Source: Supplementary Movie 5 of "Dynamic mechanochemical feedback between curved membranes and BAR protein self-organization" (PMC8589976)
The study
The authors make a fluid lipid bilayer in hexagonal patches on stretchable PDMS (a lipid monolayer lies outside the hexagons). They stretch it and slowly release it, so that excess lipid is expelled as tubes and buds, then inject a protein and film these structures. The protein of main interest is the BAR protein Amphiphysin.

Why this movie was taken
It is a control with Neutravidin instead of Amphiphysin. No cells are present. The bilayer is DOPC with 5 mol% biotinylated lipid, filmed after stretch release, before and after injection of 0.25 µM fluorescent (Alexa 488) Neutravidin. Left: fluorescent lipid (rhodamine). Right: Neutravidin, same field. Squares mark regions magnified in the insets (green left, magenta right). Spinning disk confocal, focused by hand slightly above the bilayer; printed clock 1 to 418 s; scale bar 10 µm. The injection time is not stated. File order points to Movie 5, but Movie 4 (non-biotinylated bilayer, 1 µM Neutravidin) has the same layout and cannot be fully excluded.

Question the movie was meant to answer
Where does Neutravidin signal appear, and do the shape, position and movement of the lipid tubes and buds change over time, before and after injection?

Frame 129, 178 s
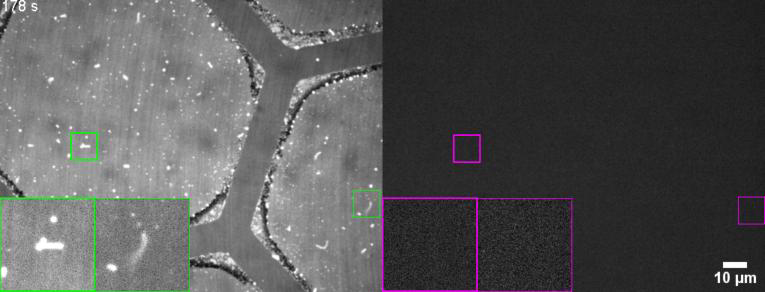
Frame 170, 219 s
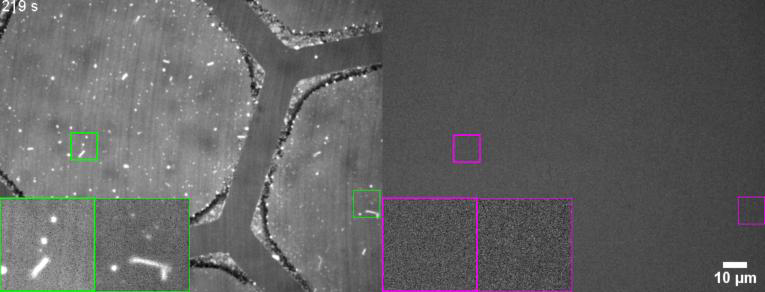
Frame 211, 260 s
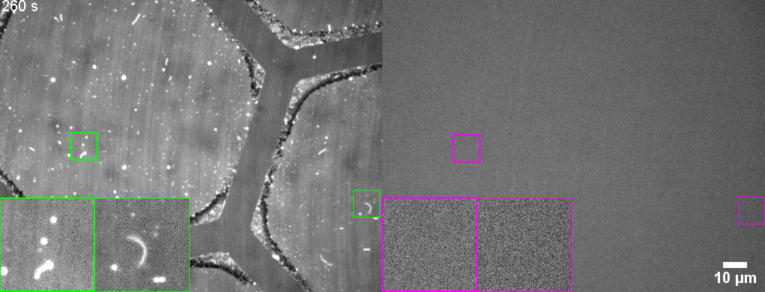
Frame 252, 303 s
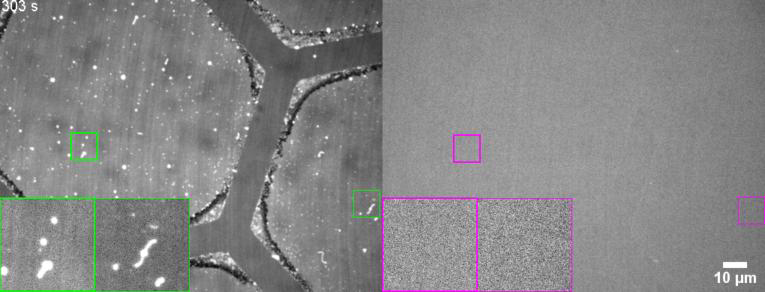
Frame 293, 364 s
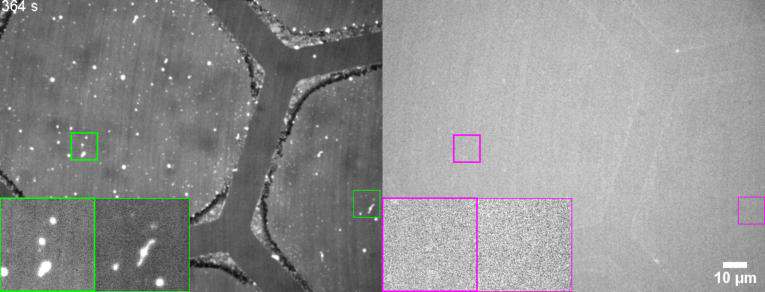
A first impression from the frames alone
Tubes lose thermal swinging before Neutravidin is detectable on them. Frames: tubes pivot and bend freely until about 235 s. By about 300 s nearly all are still, while the Neutravidin channel shows only an even haze over them. Established: Neutravidin has four biotin sites and no curved domain. Inference: a few tetramers may link a tube to itself or to the bilayer below and so remove its mobility at very low coverage. If so, a protein used as an inert control changes the mechanics of the structures it is meant to leave alone. The haze hides a thin coat, so 'before detectable' does not mean 'before bound'. Crowding, adhesion and spontaneous relaxation remain possible.

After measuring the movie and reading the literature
Sticky control protein pins swinging membrane tubes
After Neutravidin reached a membrane carrying biotin, 24 of 27 swinging lipid structures in one movie slowed to under half their earlier motion, usually before the protein could be detected on them; the source paper already reports such tubes sticking and attributes it to crosslinking.

The cause could not be tested directly: no buffer-only, biotin-blocked or wash-out experiment on biotinylated membrane is available, and this is one movie. What follows separates what is seen from what is inferred.

A compressed supported bilayer expels lipid tubes and buds that swing in the buffer. Neutravidin, which has four biotin sites, was added to a bilayer carrying biotin. The finding says that tubes stop swinging before protein is detected on them, perhaps because a few molecules glue them down.

Seen: bulk protein signal rises from about 165 s. Of 27 strongly mobile structures, 3 had fallen below half their earlier motion at 200-235 s, 22 at 265-280 s and 24 at 340-400 s. Three dim, weakly mobile sites did not. The stop is often partial: 19 of 27 fell below a quarter. Many structures also rounded, but 11 of 13 that stayed elongated held one orientation. Two long tubes seen closely froze bent and sharp along their length.

Seen with a limit: 20 of 22 measurable structures slowed before Neutravidin was detected on that structure, 1 after, 1 without detection; medians 258 and 292.5 s. The two thresholds differ, and a pooled protein measure drifts up earlier. "Before detected" is supported; "before bound" is not.

Controls point the same way but are not clean. Without biotin, at higher nominal protein, 3 of 11 movers slowed in the last window, 4 of 11 earlier, and some elongated objects were still for a time; rods and long tubes visibly swing much later. Without protein, 0 of 12 slowed at 150-300 s but 9 of 12 at 600-750 s. Slowing therefore also happens by itself, more gradually. Lipid mixture and time since release are not matched.

Inferred: Neutravidin bridges tube to flat bilayer. It is the best explanation, but stiffening within a tube and ordinary relaxation may contribute, and coverage was not measured.

The source paper already reports this. Its Results say some longer-lived tubes immobilised in the bilayer plane, likely through crosslinking by tetrameric Neutravidin, and cite this movie. The response to reviewers says the same. The authors did not treat the protein as inert. Supplementary Fig. 2d, which shows the experiment, was not available. The legends add only composition and dose, and Figs 1 and 3 do not show it. Only counts and timing in this movie are left as new, and the lag may be a detection limit. Interest is low.

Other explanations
1. Spontaneous tube-to-bud relaxation as sole cause (about 7%). For: many movers round up; in Movie 3 9 of 12 slow without protein, and 4 of 6 elongated objects there are also still by 960-1140 s, over two windows of 3 that probably hold the same objects. Against: 0 of 12 slowed at 150-300 s of Movie 3; here 3/27 rises to 22/27 between 200-235 and 265-280 s, and 11 of 13 elongated objects are still. Time since release is not matched between movies. 2. Crosslinking within a tube without contact to the bilayer (about 5% alone, may add). For: frozen bends. Against: short rods stop pivoting. Not separable here. 3. Bulk crowding or viscosity (about 1%). Against: motion in 7-8 of 11 Movie 4 movers at higher nominal protein. For: 3-4 of 11 slow. 4. Focus, splice or compression artefact (about 2%). For: manual focus, interval changes near 93 and 303 s. Against: most slowing precedes 303 s, frames just before and after 303 s look alike, still buds keep the same noise.

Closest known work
PMC8589976 (source; opened): same movie, same immobilisation, same crosslinking explanation. Left as new: counts and timing (24 of 27 slowed; 20 of 22 before detection). PMC9316181 (opened by keyword): Neutravidin on biotinylated supported bilayers by QCM-D; the search words for crosslinking hit only its reference list, so nothing on tubes was found there. PMC10744658 (not opened; opening seen): streptavidin-biotin bonds used to pull tubes; different system.

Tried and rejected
Channel-wide correlation may include shared optical texture, so local contrast was used. Movie 4 spot contrast was positive and noisy (1.59±1.38, 16 spots; 2.41±1.57 at its highest), so it does not show that contrast stays at zero without binding. Orientation variance in Movie 4 went partly against a clean control: 4 of 8-10 elongated objects were still in each 345-525 s window, though none of 2-4 in the occupied windows from 525 to 945 s and 2 of 8 at 945-1090 s. A first run of the per-structure order test failed with an indexing error after its motion counts; it was repeated in a check. The central bead after freezing was seen by eye in one magnified tube and less clearly in a second; not counted further. Literature searches 22, 23, 28 and 29 found no closer paper.

